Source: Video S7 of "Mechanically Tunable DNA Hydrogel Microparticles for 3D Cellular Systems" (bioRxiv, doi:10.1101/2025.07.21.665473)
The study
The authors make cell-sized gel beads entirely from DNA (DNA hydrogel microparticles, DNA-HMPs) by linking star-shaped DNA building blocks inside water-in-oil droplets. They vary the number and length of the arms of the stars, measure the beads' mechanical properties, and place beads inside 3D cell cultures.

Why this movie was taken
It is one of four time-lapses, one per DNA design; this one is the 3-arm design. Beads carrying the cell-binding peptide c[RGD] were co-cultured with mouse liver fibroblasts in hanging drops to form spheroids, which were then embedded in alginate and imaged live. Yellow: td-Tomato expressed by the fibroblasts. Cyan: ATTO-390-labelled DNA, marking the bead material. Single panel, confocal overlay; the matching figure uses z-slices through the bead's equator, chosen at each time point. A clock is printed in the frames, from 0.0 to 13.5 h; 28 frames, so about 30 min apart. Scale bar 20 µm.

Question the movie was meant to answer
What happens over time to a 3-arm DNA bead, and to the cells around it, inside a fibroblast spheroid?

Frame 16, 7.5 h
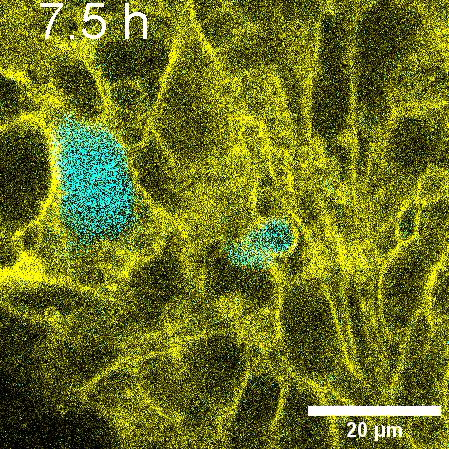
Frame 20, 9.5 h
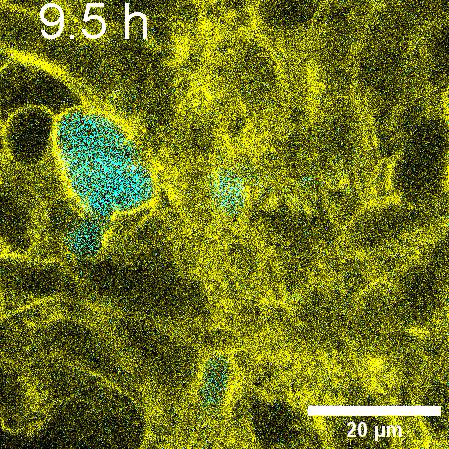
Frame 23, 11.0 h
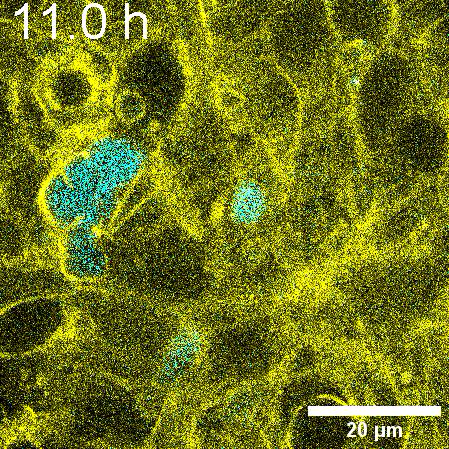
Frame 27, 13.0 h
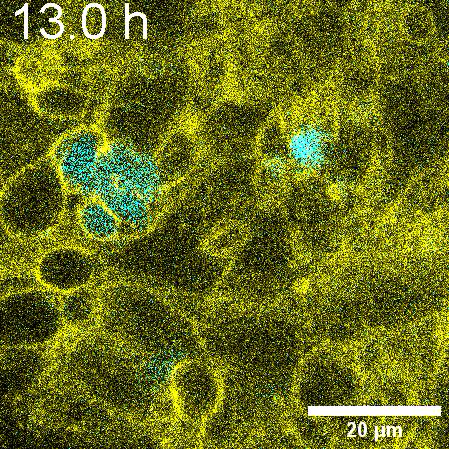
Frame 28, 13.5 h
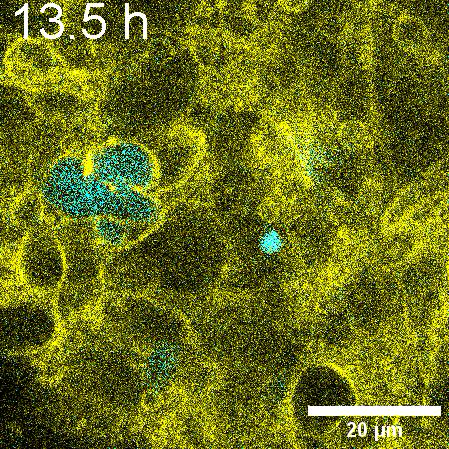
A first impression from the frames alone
Fibroblasts switch from moulding the bead to wrapping it, then incising it into lobes. Frames: until about 8.5 h the bead has one smooth outline that is bent or dented by whole neighbouring cells. At 9.0-9.5 h td-Tomato borders enclose most of it. Afterwards narrow td-Tomato-lined clefts appear (11.0 h), followed by a membrane-rich wedge (12.5 h) and opposed incursions (13.5 h), among recognizable neighbours. Inference: close wrapping may be a step that lets cells push micrometre-scale folds or protrusions into the gel, resembling piecemeal engulfment of a target too large to swallow whole. A late loss of gel stiffness would give the same order. Established knowledge: c[RGD] binds integrins, and integrin engagement can support both phagocytic and invasive protrusions. Level changes between frames are the main alternative.

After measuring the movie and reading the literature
A soft DNA bead becomes cleft among fibroblasts
In one of two trackable soft DNA gel beads inside a ball of fibroblasts, the outline became almost fully lined by cell membrane at about 10 hours and was then divided by membrane-filled clefts into lobes, but single slices of one bead cannot show that the lining caused the clefts.

The test that matters most cannot be run: there are no RGD-free beads, cytoskeletal inhibitors or full 3D stacks over time, and only one 3-arm time-lapse. The comparison that could be run did not support wrapping as a trigger. What follows is one lobing bead out of two measured.

For about nine hours the main bead is mostly a single body, dented by neighbours. At 9.5-10.5 h td-Tomato lines 71-98% of its outline, against a mean of 40% before 9 h, and the peak survives other thresholds. From 11 h the outline loses convexity: solidity averages 0.79, down from 0.92, again at every threshold. At 12.5-13.5 h the recesses hold 1.0-1.6 times background td-Tomato, and a wedge at 12.5 h matches a dip in the DNA channel. At 11.0-11.5 h the measured content is only 0.62-0.84, so membrane filling there rests on visible thin lines.

The proposed order is weaker. A satellite lobe and notch are present at 9.5 h, during wrapping. A neighbour had notched the bead at 2.5 h, and it looked rounder again by 3.5 h. Wrapping predicts next-frame lobing poorly (r=0.28), and internal td-Tomato ridges are as frequent at 5.5 h as late.

Slices were rechosen at each time point. Surrounding cells nevertheless correlate at 0.38-0.51 through 9-13.5 h, against 0.06-0.14 for frames 4 h apart. A wholesale level jump is unlikely; lobes hidden out of plane remain possible.

The second 3-arm bead has 60-71% rim at three times yet stays compact, though it is small and never as fully lined. The single 6-arm bead reaches 62% and the 4-arm bead 74%, and neither lobes. Partial covering is thus not enough. Softness may be permissive, but with one bead per design that is inference.

The best reading is that membrane-lined folds or processes indent a plastic gel. Passive squeezing between moving cells is nearly as likely and may coexist. Engulfment in pieces is not shown.

The paper checks-arm beads strongly deformed and sheared, prints lobed frames in Fig. 4B, and reports cells breaking open 6-arm flexible beads. Its journal version, the nearest paper, adds tractions but, by word search, no clefts. Macrophage work already shows soft targets being bitten. What remains new is the timing in one bead. Fast 3D stacks of many RGD and RGD-free 3-arm beads would decide it.

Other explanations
1. Passive squeezing: a viscous body is pressed into gaps between moving cells and the clefts are ordinary cell borders. For: notch at 2.5 h, whole-cell dents at 5-8 h, shrinking area, irregular bodies in S3, the paper's shear account. Against: late clefts are narrow lines and a wedge. 40%; may coexist with protrusion.
2. Slice-level change: slices are chosen anew each time and lobes may have existed out of plane. For: dim parts at 6.5, 8.0 and 9.5 h; poor continuity early; internal td-Tomato at 5.5 h from overlap. Against: all nine steps from 9.0 h correlate at 0.38-0.51. 25% as main cause; it probably alters the apparent onset.
3. Late gel weakening by digestion or other loss. For: cyan level falls from 203 to 106. Against: the fall is gradual and bleaching or depth also dims; the journal version says free beads stay intact, which does not exclude local digestion. 15%.
4. Adhering second bead: could explain the 9.5 h satellite, not the divided main body. 10%.
5. Display or channel overlap: <5%; the 12.5 h wedge coincides with a cyan dip.
Rivals overlap, so figures do not sum to 100.

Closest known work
Nearest: PMC13327248 (opened), the journal version of this study. Same experiment and shear/remodelling account; adds 3D volumes at 0 and 9 h, tractions, free beads undeformed. The word search for wrap, engulf, invad and protrusion found nothing; its supplement could not be seen. Left as new: the timing of a near-complete membrane lining and membrane-filled clefts in one 3-arm bead.
PMC12873970 (opened): softest vesicle or cell targets are bitten, stiffer ones pushed or engulfed. Same: softness favours partial incision. Differs: simulations and macrophages.
PMC6946705 (opened): macrophages dent soft gel particles (up to about 1 um) while engulfing them. Differs: elastic particles, phagocytes, no lobing.
PMC6175826 (abstract only): cells migrate by opening highly plastic matrices. Differs: bulk gel, cancer cells.
PMC13768204, PMC7385057 (openings of abstracts only): gel microparticles in spheroids; no lobing mentioned.

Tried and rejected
Fixed cyan threshold: fragmented dim frames. Cleft area: no separation (p=0.06). Automatic lobe count: noisy, unused. Internal ridge fraction: rises late but a pre-lobing frame (5.5 h) scores as high, so weak. Lag test, wrapping against next-frame lobing: r=0.28, not support. Early-versus-late rim: weak (p=0.03). Second 3-arm bead as replicate: did not repeat. S9 low solidity (minimum 0.83): at least partly scale bar over the bead. S3 solidity (median 0.88): merges touching beads, qualitative only. Colour overlap in S9 and S10 prevents the cleft-content test there.

